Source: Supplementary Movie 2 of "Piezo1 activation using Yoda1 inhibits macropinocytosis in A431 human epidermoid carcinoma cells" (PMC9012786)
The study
The authors use A431 human epidermoid carcinoma cells, which carry high levels of the EGF receptor. EGF is a standard stimulus for macropinocytosis (bulk uptake of medium into large vesicles) in these cells. They test whether Yoda1, a chemical agonist of the mechanosensitive calcium-permeable channel Piezo1, affects this process.

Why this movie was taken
It is part of a live-imaging test of the cell surface and edge after stimulation. Cells received EGF (20 nM) and Yoda1 (1.5 µM) together; a companion movie shows EGF without Yoda1. Imaging began immediately after addition, so there is no pre-treatment period. It is a single-panel differential interference contrast (DIC) movie, with no fluorescent marker; grey shading shows relief-like optical contrast, not a protein. Live cells at 37 °C, 60× oil objective. One frame every 10 s, 61 frames; printed clock (min:s) 00:00 to 10:00. Scale bar 20 µm. The paper describes peripheral ruffles as actin-rich, sheet-like protrusions of the membrane.

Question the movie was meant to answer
What do the cell edges and surface do during the 10 min after EGF and Yoda1 are added together, and do peripheral ruffles form or not?

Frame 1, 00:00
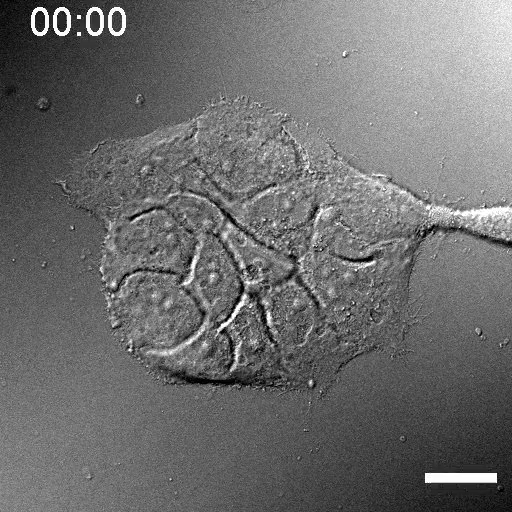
A431 carcinoma cells grow as tight epithelial islands, and this one holds roughly a dozen cells pressed together along curved junctions, with round nuclei and nucleoli visible in several. Only the outward-facing margins are free to protrude. In these cells, EGF binding to the abundant EGF receptor is known to activate PI3K and Rac, which drive branched actin assembly beneath the membrane. The resulting sheets lift and fold as ruffles, and some close around medium to form macropinosomes. Yoda1 favours opening of Piezo1, letting calcium in; the experiment asks whether that input changes the EGF response at the cell edge.

At time zero the island looks close to resting, since the stimuli have only just arrived. Its free margins are thin and mostly flat, carrying short spikes that are probably filopodia or retraction fibres. Concave edges at the lower right, and the thick process drawn out from the right side, suggest margins under tension between adhesion sites. A few short, wavy ridges near the upper margin and left tip could be small pre-existing ruffles or overlapping cell borders. No broad peripheral ruffle is evident. Small round profiles in a central cell may be vesicles, but DIC cannot identify them as macropinosomes.

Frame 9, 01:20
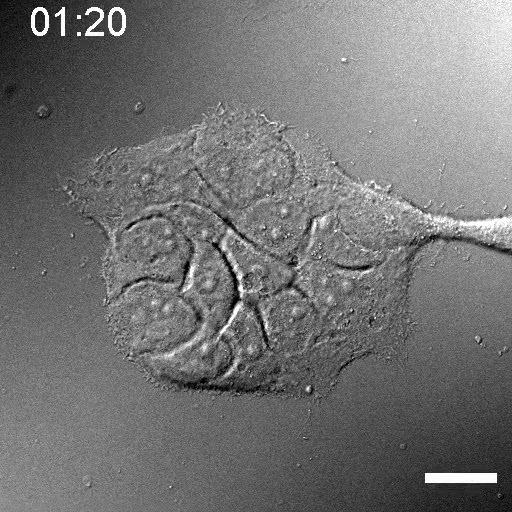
The island's free margins are becoming more active within the first 80 s, but only in small, local patches. On the upper cell, the edge gains taller spikes and short folds. Along the flank leading into the thick process, a low ridge already present at the start breaks up over successive frames into small, knobby projections. The left tip also turns more ragged. This fits early actin remodelling, probably from EGF receptor signalling through PI3K and Rac, though some of it could be ordinary edge turnover or a response to calcium entering through Piezo1; DIC cannot separate these.

No broad, sheet-like peripheral ruffle has formed. The lower margin and the concave lower-right edge hold their outlines, so the island is neither spreading nor retracting overall. It is too early to call this suppression by Yoda1, because EGF-driven ruffling commonly develops over minutes. Inside the island, the cell borders around the central and upper-right cells begin to lose relief, while the lower-left borders stay sharp. Debris on the substrate stays equally crisp, so a loss of overall focus is not enough to explain it; these cells may be starting to flatten or relax their borders, though DIC relief is not a height measurement.

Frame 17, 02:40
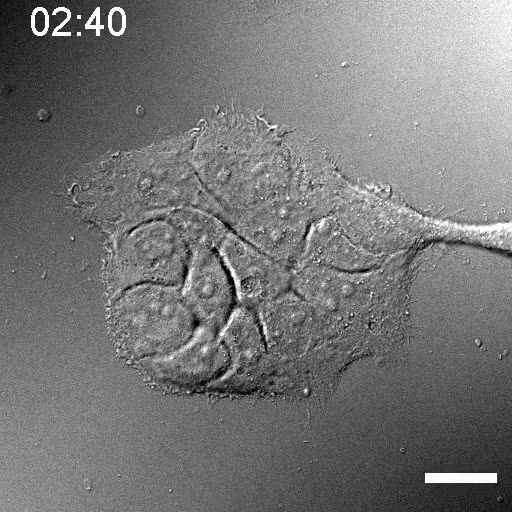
The island's margin activity is consolidating into a few hot spots rather than spreading around the perimeter. At the two shoulders of the upper cell, the left tip and the flank leading to the thick process, the earlier spikes and knobs have become thicker, curled folds; on the flank one now bends into a small loop. A faint, rounded sheet also lifts on the slope between the left tip and the upper cell. Their gradual growth suggests sustained local actin assembly lifting the membrane, probably through EGF receptor signalling to Rac, and they are best read as small, short ruffles. Most are a few micrometres long, the right-shoulder fold is the longest at just under 10 µm, and the intervening edge still carries mainly fine spikes.

The lower and concave right margins keep their outlines, so no continuous peripheral ruffle has formed and the island has not spread. Whether Piezo1-driven calcium entry is limiting these folds cannot be judged from this movie alone. A small round profile in the lower-right cell could be a vesicle, but its uptake was not seen. The central and upper-right borders keep losing relief while substrate debris stays sharp, so gradual flattening of those cells is more likely than a focus change.

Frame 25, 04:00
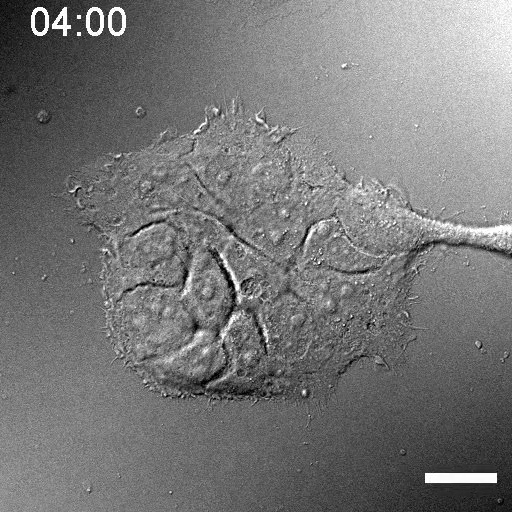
The island is recruiting more of its free edge into protrusion, but still as separate small folds. The strongest activity is on the flank leading to the thick process, where several short ridges now stand beside the remains of the loop, and next to them the cell pushes out a thin, smooth, rounded sheet about 8 µm across. The folds on the upper cell's shoulders and left tip persist, and the faint sheet on the slope between them condenses into a small, bright fold. The right margin, quiet until now, raises short curls and spikes, a knob rises on the left margin below the tip, and a small leaf-like fold appears at the concave lower-right corner.

Persistence in some places and new folds in others suggest continuing actin assembly, probably driven by EGF receptor signalling, that remains locally restricted. The rounded sheet is the closest the island has come to a peripheral ruffle, but it covers only one short stretch of one cell's edge. Yoda1 has therefore not abolished protrusion, but whether calcium entry through Piezo1 limits its extent needs the EGF-only comparison. The lower margin stays finely spiked, and no continuous peripheral ruffle has formed. The granular round profile in the central cell was already present, so it is not evidence of new macropinocytic uptake.

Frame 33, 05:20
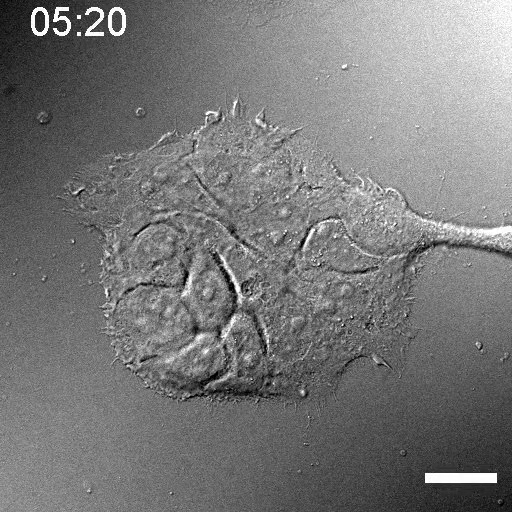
The island is remodelling its existing protrusions rather than recruiting more edge. On the flank leading to the thick process, the thin rounded sheet thickens along its rim into a smooth, curved fold about 8 µm across, while the ridges beside it lengthen into short curved spikes. This small arc is the most ruffle-like structure so far, probably a sheet whose edge is lifting. On the upper cell, the crown now carries separate, pointed, tent-like projections beside a curled fold on the left shoulder, and at the right shoulder a straight ridge sharpens and points past the margin. The fold on the slope toward the left tip widens into a low ridge. The left tip has fewer curls, leaving one short ridge among fine spikes.

This mix suggests that actin assembly continues locally while other folds collapse or narrow, perhaps because branched networks do not keep extending sideways; DIC cannot show the actin itself. The right-margin curls have mostly subsided, apart from one just below the thick process, so that wider recruitment was transient. The leaf-like fold at the concave corner persists, thicker and more pointed. More than five minutes after stimulation, the margin still has no continuous peripheral ruffle, consistent with Yoda1 restraining the EGF response but not proof without the companion movie.

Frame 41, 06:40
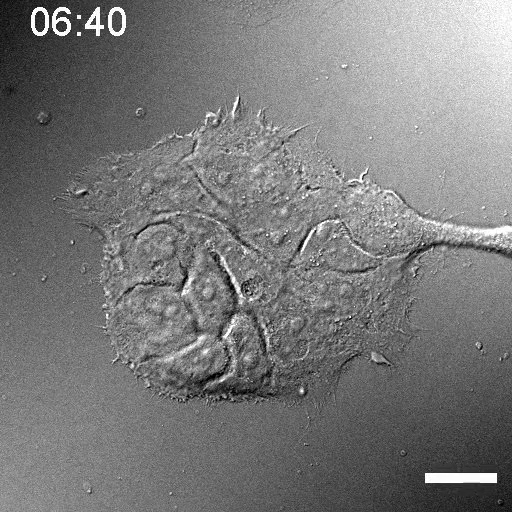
The island is now losing small protrusions faster than it builds them, with activity confined to a few sites. On the flank leading to the thick process, the row of spikes gathers into short curls by about 06:00, and by 06:30 only one upright, forked fold stands out, while the smooth curved fold beside it sinks back against the cell edge. That small arc therefore rose and retreated within about three minutes, as a short-lived ruffle would, without spreading along the margin. On the upper cell, the right-hand tent thins to fine spikes, the central one narrows to a tall point, and the left-shoulder fold stays compact. The straight ridge at the right shoulder holds, and a faint, thin curved edge appears in the neighbouring margin beside it. The fold toward the left tip has largely flattened.

Turnover over one to a few minutes suggests that actin still assembles in bursts, but the folds collapse before spreading sideways; whether calcium entry through Piezo1 causes this is a guess. The leaf-like fold at the concave corner persists and broadens, an exception. No continuous peripheral ruffle has formed, and none of the folds was seen closing into a vesicle. The granular profile in the central cell looks sharper, probably from focus.

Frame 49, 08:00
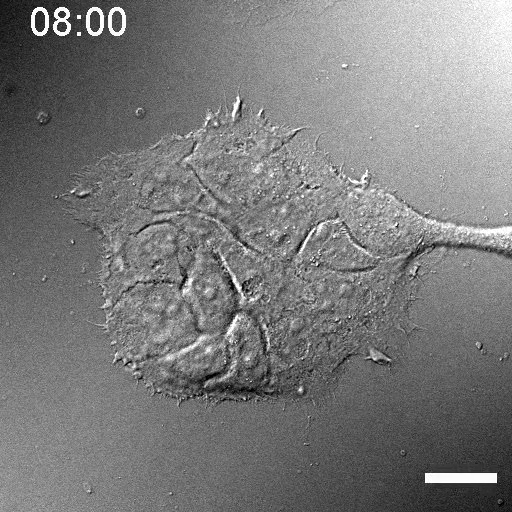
The island has settled into slow turnover at fixed sites, with little net gain or loss of protrusion. On the upper cell, the tall central point thickens into a narrow tent while the compact left-shoulder fold breaks down into fine spikes and knots. The forked fold on the flank leading to the thick process persists but becomes lower and more knotted, and the curved fold beside it has almost flattened. The leaf-like fold at the concave corner remains and extends a sharper inner point, and the small curl that has persisted on the right margin just below the process thickens. On the left margin, the cell extends a single thin spike to about 5 µm, probably a filopodium.

The island therefore still appears able to assemble actin locally, but neighbouring sites do not join into a sheet. Eight minutes after stimulation, there is still no continuous peripheral ruffle or spreading, which fits Yoda1 restraining the EGF response, probably through Piezo1 calcium entry; this movie cannot show that cause. The granular profile in the central cell and the small clear profiles beside it were all present earlier, so they do not show new uptake.

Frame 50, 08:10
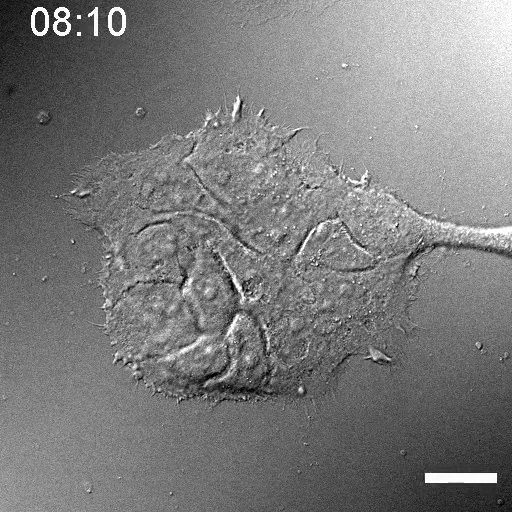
Over these ten seconds the island does not measurably change its protrusive state. The narrow tent on the upper cell, the knotted fold on the flank, the short fold at the left tip and the leaf-like fold at the concave corner all keep their positions and nearly the same shapes. The surviving folds therefore last longer than one frame interval, probably because actin assembly and disassembly are roughly balanced there or because the folds are held up by existing filaments; DIC cannot tell these apart.

No neighbouring stretch of edge lifts into a sheet, and the lower margin stays finely spiked, so a continuous peripheral ruffle is still absent. The curved outline inside the lower-right cell is clearer, but a slight focus change is enough to explain that, and it is not evidence of a new vesicle. The granular profile in the central cell is essentially unchanged, with no visible uptake.

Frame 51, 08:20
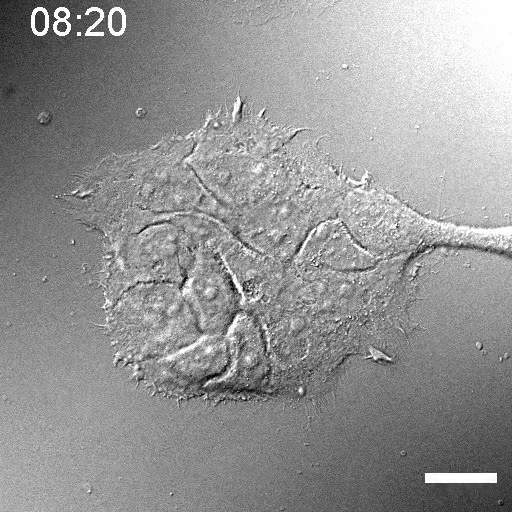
The island again holds its main protrusions with almost no change over these ten seconds. The narrow tent on the upper cell, the short fold at the left tip, the forked fold on the flank and the leaf-like fold at the concave corner all keep their places and nearly the same outlines. These small folds have now stayed stable for about 20 s, so they are probably supported by filaments that are turning over slowly or in balance, rather than advancing by fast net actin assembly.

The cells raise no new fold between these sites, and the thick process keeps its width, so there is still neither a continuous peripheral ruffle nor spreading or retraction. Fine fibres along the lower-right edge look crisper, but the field has just brightened, which explains this better than new filopodia. The thin curved edge beside the upper cell's right shoulder is not new either; it has been there for more than two minutes. No uptake is visible.

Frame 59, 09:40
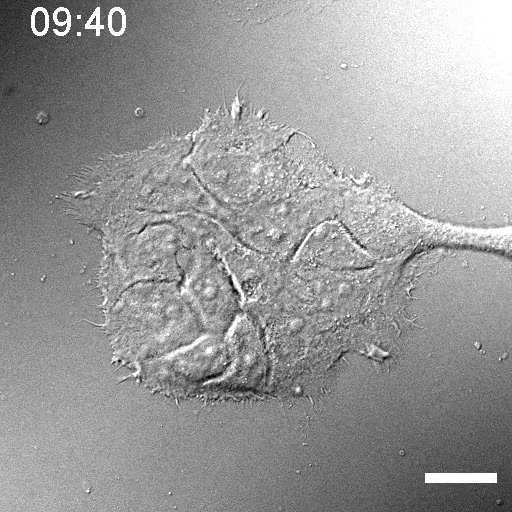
The island ends its brief pause and again shifts protrusion between sites, without increasing it overall. At the lower-left corner, previously limited to small knobs, the cell starts a forked fold at about 08:30; it lengthens to about 6 µm by 09:10 and is still present at 09:40. The thin spike farther up the left margin lengthens slightly, to about 7 µm. Meanwhile the leaf-like fold at the concave corner loses its sharp point and becomes blunter, and the fold on the flank sinks. The small fold below the process flattens, and a new, smaller one rises a few micrometres along the right margin. On the upper cell, the tent broadens, while the right-shoulder ridge curls over: the thin curved edge beside it disappears by 08:40, and by 09:00 to 09:20 the ridge continues into an arched rim along the margin.

Actin assembly is therefore probably still being triggered locally, while older folds lose support. The lower-left corner shows that a quiet edge can still respond late, but its fold stays small. Nearly ten minutes in, no continuous peripheral ruffle, spreading or vesicle closure is visible, consistent with Yoda1 limiting the EGF response, though attributing that to Piezo1 requires the EGF-only comparison and evidence beyond DIC.

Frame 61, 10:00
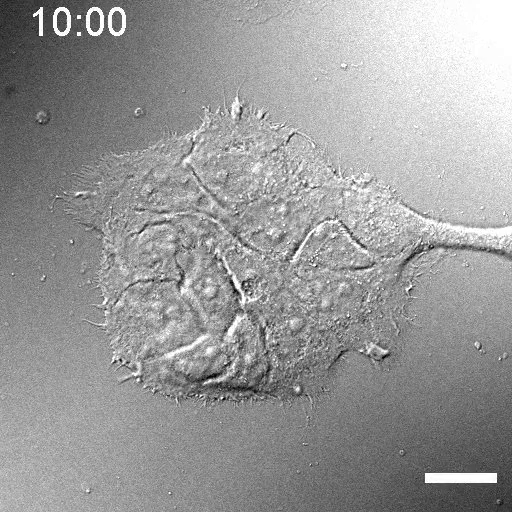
The island ends the movie much as it has been since about eight minutes, with its few protrusions slowly turning over and none growing into a sheet. Over the last 20 s the fold on the flank leading to the thick process sinks further into low, broken ridges, so the membrane there is probably losing its actin support. The tent on the upper cell, the forked fold at the lower-left corner and the blunt leaf-like fold at the concave corner hold their places. Inside the island, junctions and the granular profile in the central cell show no change beyond slight focus differences, and no vesicle closes.

Across ten minutes, then, these cells made spikes and small folds, some lasting a few minutes and some much longer, but no broad peripheral ruffle; the largest sheet was an arc about 8 µm across on the flank. The island's footprint changed by only a few per cent, so it neither spread nor retracted. EGF plus Yoda1 therefore leaves local protrusion possible. In the EGF-only companion movie a thin sheet advances along one side and becomes a continuous ruffle nearly 50 µm long, so the contrast fits Yoda1 restraining sideways extension. It is one field per condition, and tying the effect to calcium entry through Piezo1 needs tests of the channel itself.

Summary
A431 cells in this island can protrude only from their outward-facing edges. From other work, EGF receptor signalling through PI3K and Rac builds branched actin that lifts membrane into ruffles, some of which enclose medium; EGF induces lamellipodia and ruffles in A431 cells (PMC4453128). Yoda1 opens Piezo1, admitting calcium.

At 00:00 the edges are mostly flat and finely spiked. By 01:20 the upper cell, left tip and flank leading to the thick process raise small projections, which thicken into curled folds by 02:40. Protrusion is most widespread around 04:00, after a leaf-like fold appears at the concave corner. On the flank a thin rounded sheet about 8 µm across emerges by 04:00, thickens at its rim by 04:40 and sinks back by 06:40: a miniature peripheral ruffle. The right-margin curls mostly subside by 05:20, and by 06:40 losses exceed gains. Some folds turn over within a few minutes, but the leaf-like fold lasts from 03:20 to 10:00. A forked fold starts at the lower-left corner at 08:30, and the right-shoulder ridge curls into an arched rim by about 09:20. The island's footprint changes by only a few per cent, and no fold is seen closing into a vesicle. Actin assembly is probably local and intermittent, but was not imaged.

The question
After EGF and Yoda1 together, the cells make scattered spikes and small folds, up to about 10 µm long, but no broad or continuous peripheral ruffle. The 00:00 frame gives the near-resting edge, 04:00 the widest activity, and 06:40, 08:20 and 10:00 the failure of folds to join. Some folds could be scored as small ruffles, so ruffling is limited rather than absent.

In the EGF-only companion movie, a thin sheet advances along one side by about 03:20 and becomes a continuous curved ruffle nearly 50 µm long by 06:40. With the KCa3.1 potassium-channel blocker TRAM-34 added before EGF and Yoda1, several curled sheets of about 10 µm rise along one end by 05:00 and mostly subside by 08:00. This fits Yoda1 acting partly through a calcium-activated potassium channel. The comparison is suggestive only: each condition is one field, islands differ in shape, and the EGF-only island already carried small ruffles at 00:00. In MCF-7 cells, Yoda1 alone raised ruffling through Piezo1 calcium entry (PMC9136143), so restraint of ruffling is not a general outcome of opening Piezo1. Replicates and channel knockdown are needed.

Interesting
Several folds arise where cell borders appear to reach the free edge: the upper cell's shoulders and, late, the lower-left corner. Junction ends may concentrate Rac activity or slack membrane. Confidence is low to moderate, because some borders are indistinct and the flank, left-tip and concave-corner folds do not obviously sit at borders. Imaging E-cadherin with a Rac biosensor and mapping fold positions would test this.

Borders around the central and upper-right cells lose roughly a fifth to a quarter of their relief between 00:00 and 04:00 and partly regain it by 09:40, while lower-left borders change little. Substrate debris stays equally crisp, so general defocus does not explain it. Those cells may be flattening or relaxing their borders, perhaps as EGF signalling alters myosin tension. A similar loss occurs with TRAM-34, so blocking KCa3.1 does not prevent it. Confidence is low to moderate, since DIC relief is not height. Confocal height measurements with labelled membrane and myosin, with and without Yoda1, would help.

The left tip ends with a denser fringe of fine spikes than at the start, while its fold moves inward by about 3 to 4 µm from 02:00 to 08:00. Retraction fibres may be left behind as folds collapse, or actin may favour bundles over sheets. Similar fringes appear where ruffles subside in the EGF-only and TRAM-34 movies, which favours a general after-effect of ruffling over a Yoda1 effect. Confidence is moderate for the fringe, low for its cause. Live actin and fascin imaging, with formin or Arp2/3 inhibition, could distinguish these.

